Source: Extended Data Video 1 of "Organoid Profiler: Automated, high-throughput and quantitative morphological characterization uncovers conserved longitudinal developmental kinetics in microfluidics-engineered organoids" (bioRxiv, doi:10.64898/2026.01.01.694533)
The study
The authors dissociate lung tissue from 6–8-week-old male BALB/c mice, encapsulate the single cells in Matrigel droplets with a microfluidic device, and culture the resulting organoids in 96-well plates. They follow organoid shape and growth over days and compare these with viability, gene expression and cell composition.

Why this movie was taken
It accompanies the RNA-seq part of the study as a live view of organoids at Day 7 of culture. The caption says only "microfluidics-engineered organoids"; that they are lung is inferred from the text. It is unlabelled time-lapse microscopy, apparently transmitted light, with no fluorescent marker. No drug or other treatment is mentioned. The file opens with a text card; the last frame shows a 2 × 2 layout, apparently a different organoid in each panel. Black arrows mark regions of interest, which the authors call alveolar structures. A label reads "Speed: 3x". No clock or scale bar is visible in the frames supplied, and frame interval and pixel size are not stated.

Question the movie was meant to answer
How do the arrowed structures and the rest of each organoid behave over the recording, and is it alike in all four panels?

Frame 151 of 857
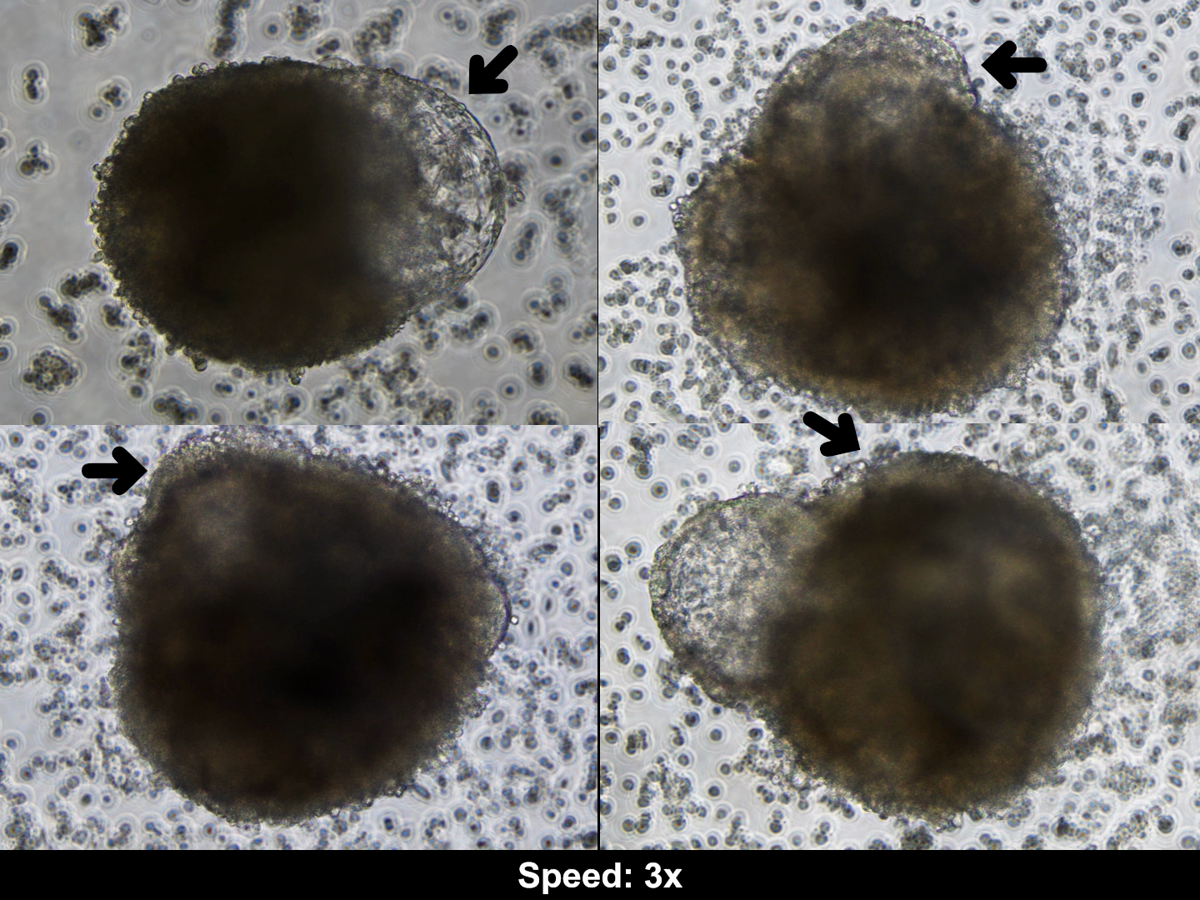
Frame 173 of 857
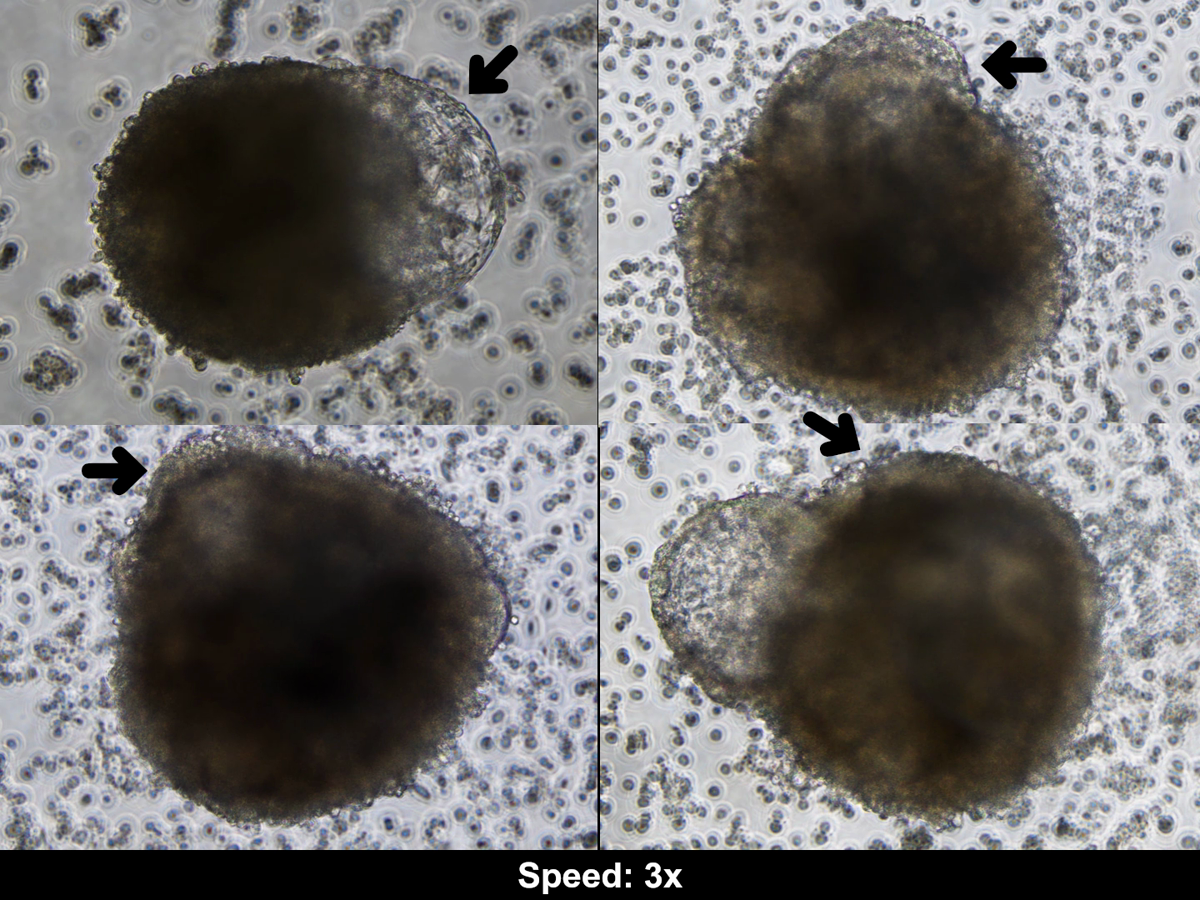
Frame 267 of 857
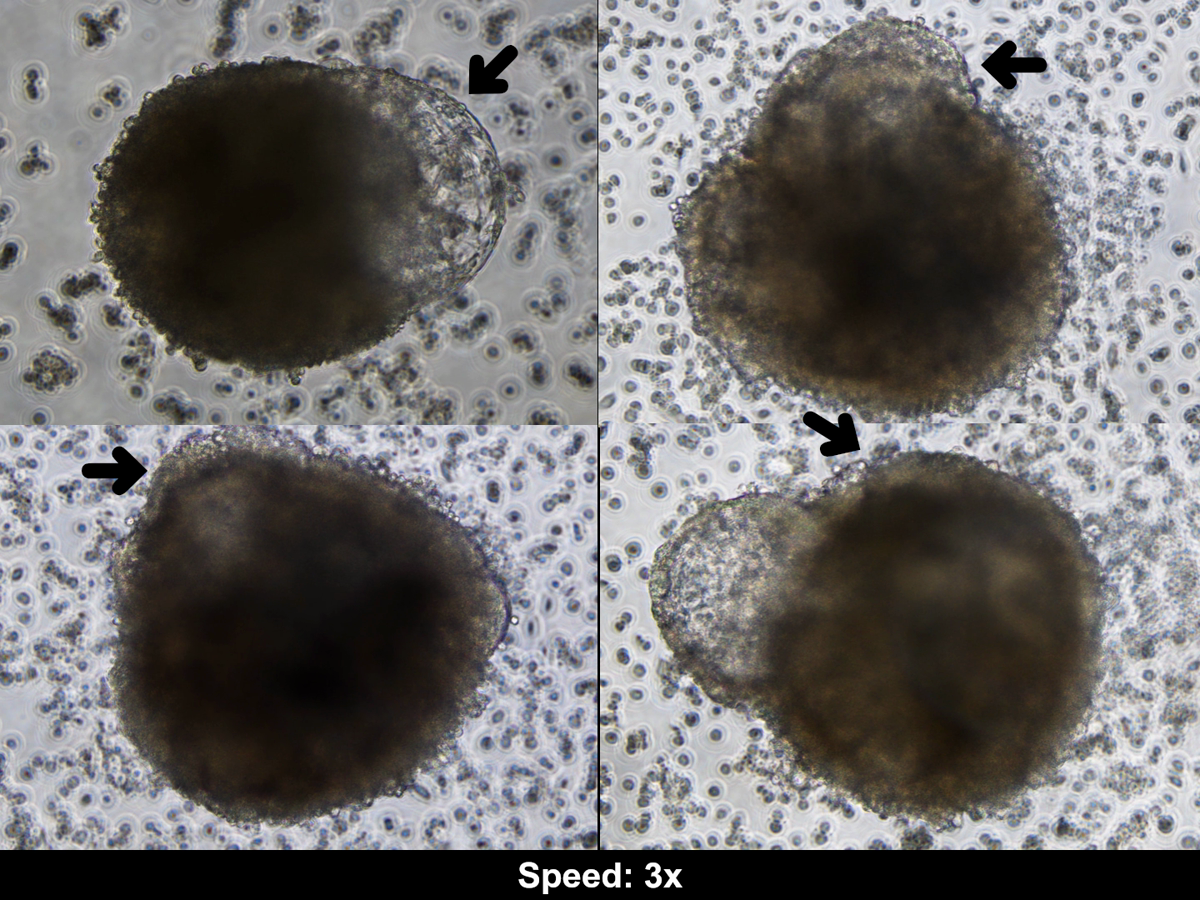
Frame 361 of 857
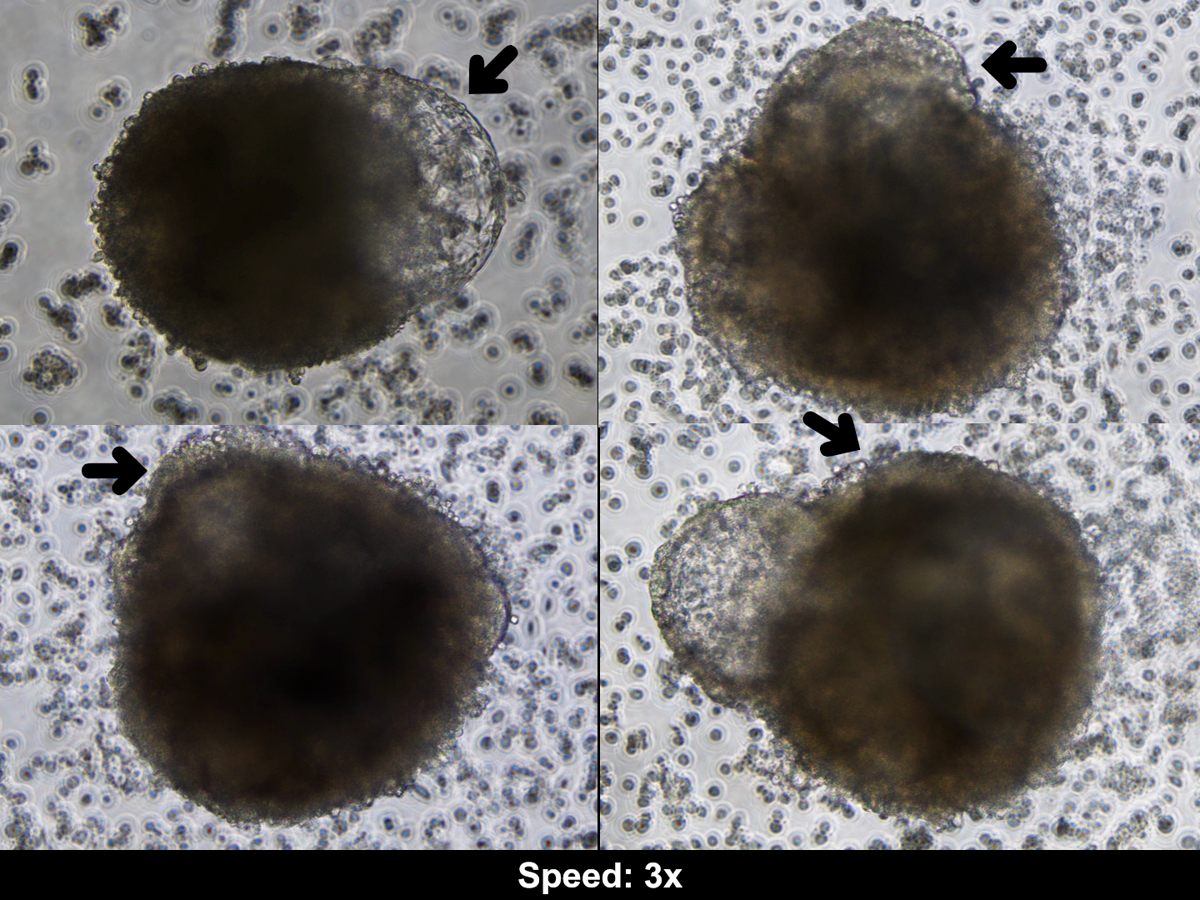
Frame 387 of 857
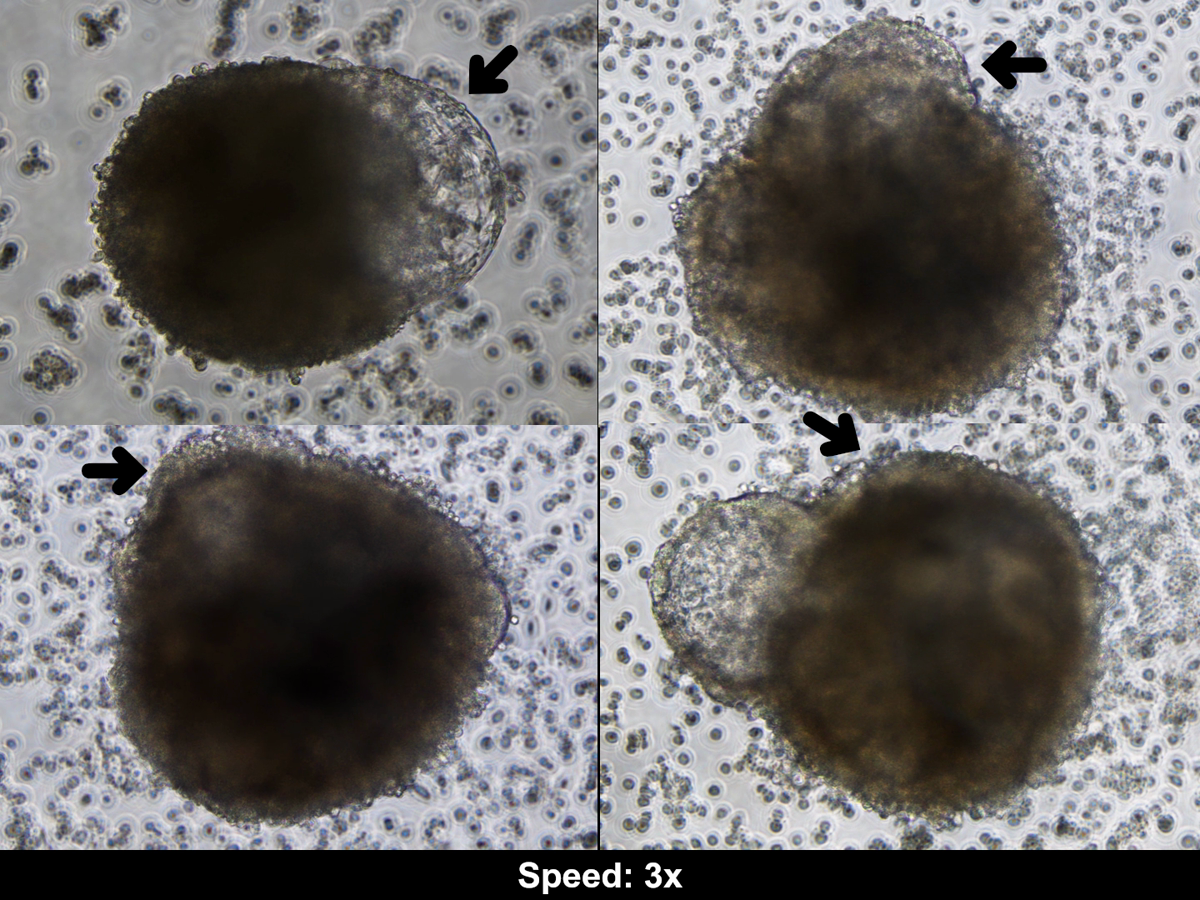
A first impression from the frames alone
Adult lung-derived organoids give brief, local twitches with full release, more like striated than smooth muscle. The frame-by-frame notes record small displacements (about a tenth to a fifth of a loose cell's width) that usually appear in one new image and are gone in the next. Neighbouring detached cells stay still during them. The contact sheets are too coarse to show this independently. In other work, alveolar epithelium lacks sarcomeres, and airway smooth muscle usually contracts and relaxes over seconds. Complete release within about one image therefore suggests skeletal or cardiac-type cells, an unexpected component of a lung organoid. The authors already claim contraction and report skeletal genes. What stays open is whether the motor cells are converted lung progenitors, carried-over muscle stem cells or pulmonary-vein cardiomyocytes. The timing depends on reading '3x' as three times real time at about 30 frames per second.

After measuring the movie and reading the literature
Mouse lung organoids show brief irregular twitches
Parts of all four filmed mouse lung organoids twitch by roughly a micrometre at irregular moments, mostly recovering by the next picture; the authors already report this and ascribe it to muscle made from lung progenitors, but muscle stem cells carried over from the mouse could explain it too, and the movie cannot tell.

What cannot be answered comes first. The cell type was not seen, and the tests that would show it (fast recording, muscle stains, drugs, lineage tracing, RNA counts for Pax7, Myod1 and Myog) cannot be run on this file.

The twitches are real: 4 of 4 organoids, 30 scored pulses, 29 of them one picture wide. Once compression steps are set aside, the movie holds about 70 true pictures, one every ten file frames. Tissue shifts by about 0.2 to 1.7 pixels while loose cells move by about a hundredth of a pixel, apart from excluded stretches when a whole panel shifts. The top-right organoid is cleanest, with ten pulses and then silence. The top-left moves almost continually and is noisiest.

Several measurements go against the first reading. Release is not always complete: in 3 of 6 pulses at the bottom-right main site, a quarter to two thirds of the displacement remains one picture later. Movement is not only at the arrows: 2 of 8 bottom-right pulses arise along the lower and right edge while the clear lobe barely moves, so 1 of 4 organoids has a second site. In the bottom left much of the rim moves together. Most twitches are smaller than the stated tenth of a cell. Intervals are irregular, which fits 'rhythmic' poorly, although sparse sampling limits this.

If the file plays at 30 frames per second and '3x' is literal, pictures are one second apart, and a one-picture pulse lasts less than about two seconds. That argues against slow tonic smooth muscle. It cannot separate skeletal fibres from heart muscle or a brief smooth muscle twitch, which mouse lung slices can show. 'More like striated' is compatible with the movie, not established by it.

Gene expression carries more weight, but is bulk and partly unchecked. Smooth muscle genes fall about six- to tenfold by Day 7, yet alpha-SMA stain persists. Heart-associated Myl7 and Myoz2 are reduced early. The caption reports embryonic skeletal genes rising and already argues for striated muscle; no figure opened plots them.

Origin is open. The same group's droplet organoids from limb muscle contracted spontaneously by Day 8 and raised Myh3 and Myh8. Muscle stem cells carried in from adjoining tissue could give the same movie and genes, and the Methods describe no step excluding them. Nothing shows such cells were present. I put carry-over at 0.38, lung-derived conversion at 0.22, smooth muscle at 0.2 and pulmonary-vein heart muscle, which contracts at 0.6-1.3 Hz in slices, at 0.14.

Novelty is low: the contraction and striated claim are the authors'. What is added is the measurement and an alternative origin to test.

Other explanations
1. Smooth muscle or myofibroblast twitching, 0.2. For: mouse airway smooth muscle can twitch at low agonist dose (PMC1459146); alpha-SMA fluorescence is at or above tissue level (Fig. 6aw); slower release in 3 of 6 bottom-right main-site pulses. Against: Acta2 -3.0, Myh11 -3.4, Tagln -2.7 log2 at Day 7, though bulk loss does not exclude a local patch; Rho-kinase inhibitor in the medium, expected to damp it (established knowledge). Contraction lasting many seconds does not fit 29 of 30 pulses, if pictures are 1 s apart.
2. Pulmonary-vein heart muscle, 0.14. For: contracts spontaneously at 0.6-1.3 Hz in mouse lung slices (PMC3930634), with only part of the cells active in some veins; sampling could alias it. Against: only 10 of 70 top-right pictures contracted and none after 681; Myoz2 (Day 1) and Myl7 (Day 4) are among labelled reduced genes (Fig. 7a,b), which does not exclude a small surviving minority.
3. Passive movement (cilia, lumen fluid, bubbles), 0.04. Against: repeated return to the same position along the same direction. Not tested in fixed organoids.
4. Imaging artefact, 0.02. Panel shifts and compression steps exist and were excluded; pulses are local, unsynchronised between panels, with loose cells still.

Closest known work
Nearest: the source preprint 10.64898/2026.01.01.694533 (opened): same movie and same striated claim. Left as new: counts, irregular timing, slower release in one organoid, a second site in one organoid, and an unconsidered origin.
PMC12078942 (opened): same group; droplet organoids from mouse limb muscle; spontaneous low-amplitude contraction by Day 8, Myh3 and Myh8 up; differs in starting tissue and medium.
PMC3930634 (opened): mouse pulmonary-vein myocytes contract spontaneously in lung slices; cardiac, not organoids.
PMC1459146 (opened): mouse airway smooth muscle twitches at low methacholine; agonist-driven, in slices.
PMC11670719 (opened): droplet method; the passages found contain no contraction report.
PMC7810870 (not opened, abstract): adult mouse fat stromal cells give beating heart-like cells without induction; a precedent in another tissue.
Searches returned no paper on twitching muscle in adult-lung organoids; titles and abstracts only.

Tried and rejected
Frame differencing alone: dominated by compression steps and stage shifts. Global temporal standard deviation: swamped by whole-panel shifts in both lower panels. Bottom-left 631-741: rejected, loose cells move too. Bottom-left 151-161: not counted as a two-picture contraction, because the first picture appears held still; if real, it would be a slower event. First window-tracking script gave no output; rewritten with a planted-shift test. No rate claimed for top left: near-continual movement at this sampling. Pulse width below one picture cannot be measured.

